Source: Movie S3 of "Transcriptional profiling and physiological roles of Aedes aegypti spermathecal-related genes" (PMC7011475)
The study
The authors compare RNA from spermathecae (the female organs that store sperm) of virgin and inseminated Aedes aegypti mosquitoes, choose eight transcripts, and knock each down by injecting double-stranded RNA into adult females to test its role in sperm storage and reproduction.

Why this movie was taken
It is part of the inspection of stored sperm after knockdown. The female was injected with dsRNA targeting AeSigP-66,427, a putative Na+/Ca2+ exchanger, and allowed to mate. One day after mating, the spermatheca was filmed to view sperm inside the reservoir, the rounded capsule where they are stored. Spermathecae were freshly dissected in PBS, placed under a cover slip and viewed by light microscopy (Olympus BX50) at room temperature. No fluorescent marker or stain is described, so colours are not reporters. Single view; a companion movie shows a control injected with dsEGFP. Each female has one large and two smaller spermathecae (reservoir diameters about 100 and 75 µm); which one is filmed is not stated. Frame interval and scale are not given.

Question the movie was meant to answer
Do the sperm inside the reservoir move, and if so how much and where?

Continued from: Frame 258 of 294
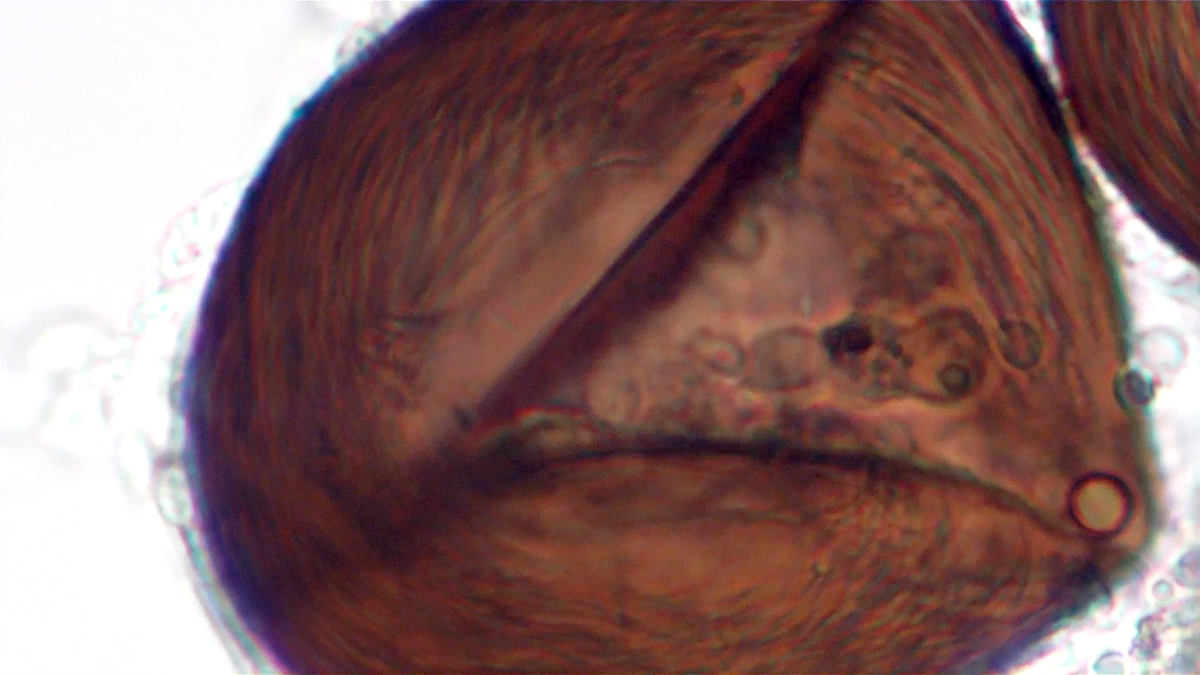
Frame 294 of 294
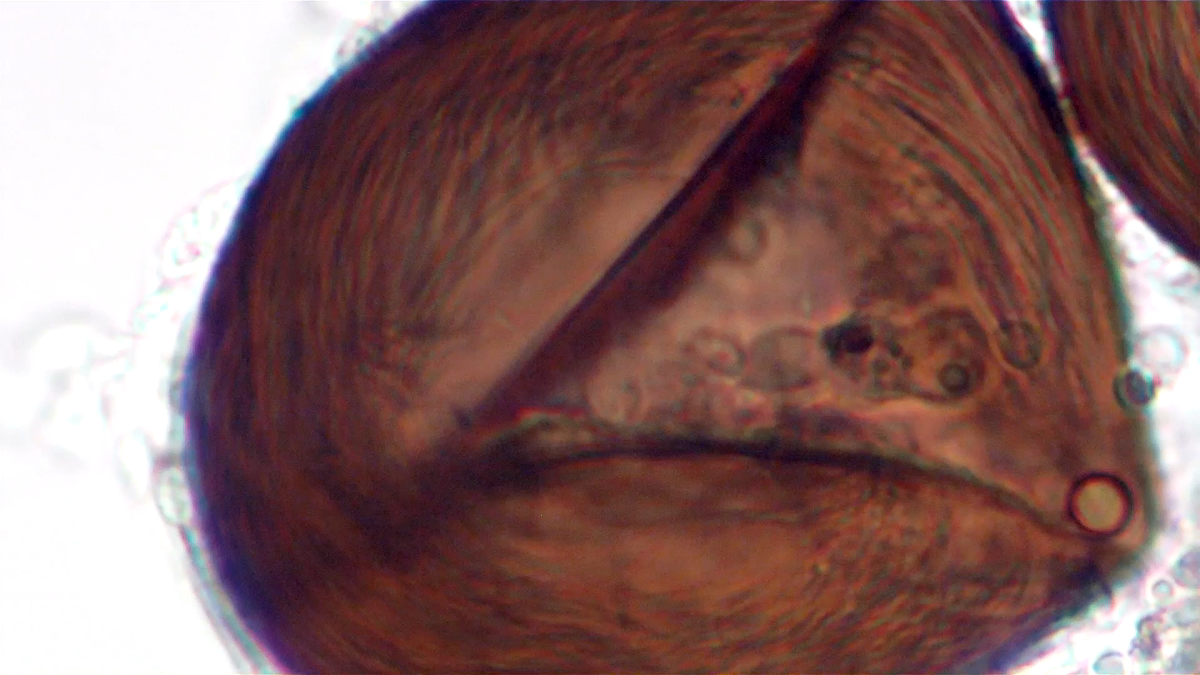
The loose flagella are still beating as the film ends, without joining a stream. The slender arc beside the oblique crease dips near frames 263, 273 and 290, and after the last dip its outer part splays into separate strands and fades within a few frames, the same sequence as in earlier cycles. The creases and pale fleck stay fixed, so bending flagella remain the likeliest cause. The dark strand across the crosswise tuft creeps on toward the meeting point of the creases, then softens in the final frames.

Because dsRNA was given to the female and the sperm came from a male, the sperm's own ion-handling proteins were probably untouched. Any knockdown effect would more likely act through the female's luminal fluid, which evidently still permits some beating one day after mating. Visible motility is thus persistent but local, at the loose inner edge, with slower rearrangement in the tuft and along the crease. The packed wall arcs have kept the same fine pattern, so visible sliding there is unlikely, although beating too small to see is not excluded. Only the control can show whether this activity is reduced.

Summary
The spermatheca stores sperm after mating. Secretory cells on its outside probably help maintain them [PMC13264323], and the exchanger knockdown may alter the luminal fluid. One day after mating, this female's reservoir holds a dense sperm mass wrapped along the wall around a sparser lumen, in a capsule that has buckled along two creases. The neighbouring reservoir has similar striations.

Beside the oblique crease, a slender arc of one or a few flagella beats throughout the film. It dips toward the fold, splays into two and rises again about 23 times, every 8 to 18 frames: mostly 8 to 11 frames from about frame 31 to 121, 15 to 18 frames from 121 to 219, then mostly 9 to 13. Each swing is about a hundredth of the capsule's width.

Three slower events do not follow this beat. The crosswise tuft reorganises, fastest at about frames 80 to 102. Dark segments beyond the other crease shift at about frames 40 to 100. A small dark mark on the outer part of the oblique crease slides toward the meeting point of the creases at about frames 93 to 98 and 126 to 133 and leaves the fold near 160. A mark slides back at about 216 to 245. Real time is unknown because the frame interval is not given.

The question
Yes, some sperm move, but only locally. The clear, rhythmic movement is at the loose inner edge by the oblique crease (frames 1 to 294). Slower, irregular displacement occurs in the tuft, along the outer part of that crease and beyond the other crease. The packed wall arcs keep the same fine pattern from start to end (correlation 0.86 to 0.95 after 280 frames in three regions of the wall), so there is no visible stream or sliding there. The line sampled in the kymograph crosses the sliding mark and misses the beating arc, so its lack of rhythm does not weaken the case for beating.

The dsEGFP control looks very different. Its whole sperm mass churns, and the pattern inside is almost unrelated (correlation below 0.1) after 8 frames, while tissue beside the capsule stays put. The mass in this knockdown female is closer to the five-day knockdown film that the authors label as having no motility. This points to reduced movement one day after mating. It is a comparison of single films with unknown frame intervals, and the control capsules are round while this one is buckled, so compression could contribute.

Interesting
First, the arc's rhythm slows and then recovers while the wall stays still. I am confident of the timing and fairly confident that it is flagellar beating. Changes in drag, luminal ions or the flagellum's own state could set the rate. Filming with a known frame interval, with and without a motility inhibitor, would test this.

Second, the mark along the crease moves in steps and a mark later returns near the starting place. This could be a bent flagellum pushed by active neighbours. Relaxation of the pressed capsule fits less well because the movement reverses. I am sure of the shift and unsure of the identity. Fluorescently labelled sperm heads and tails, filmed in three dimensions, would show what moves.

Third, visible movement is concentrated where packing is loose, yet the control's densely packed sperm stream vigorously. Dense packing alone therefore does not stop movement, and either the buckled capsule or an altered lumen must be considered. The authors' caption to another film reports that sperm of knockdown females regain motility when the reservoir is broken, which suggests that the sperm themselves are able to move. Comparing uncompressed control and knockdown reservoirs, then releasing their sperm into matched saline, would separate confinement from luminal effects.

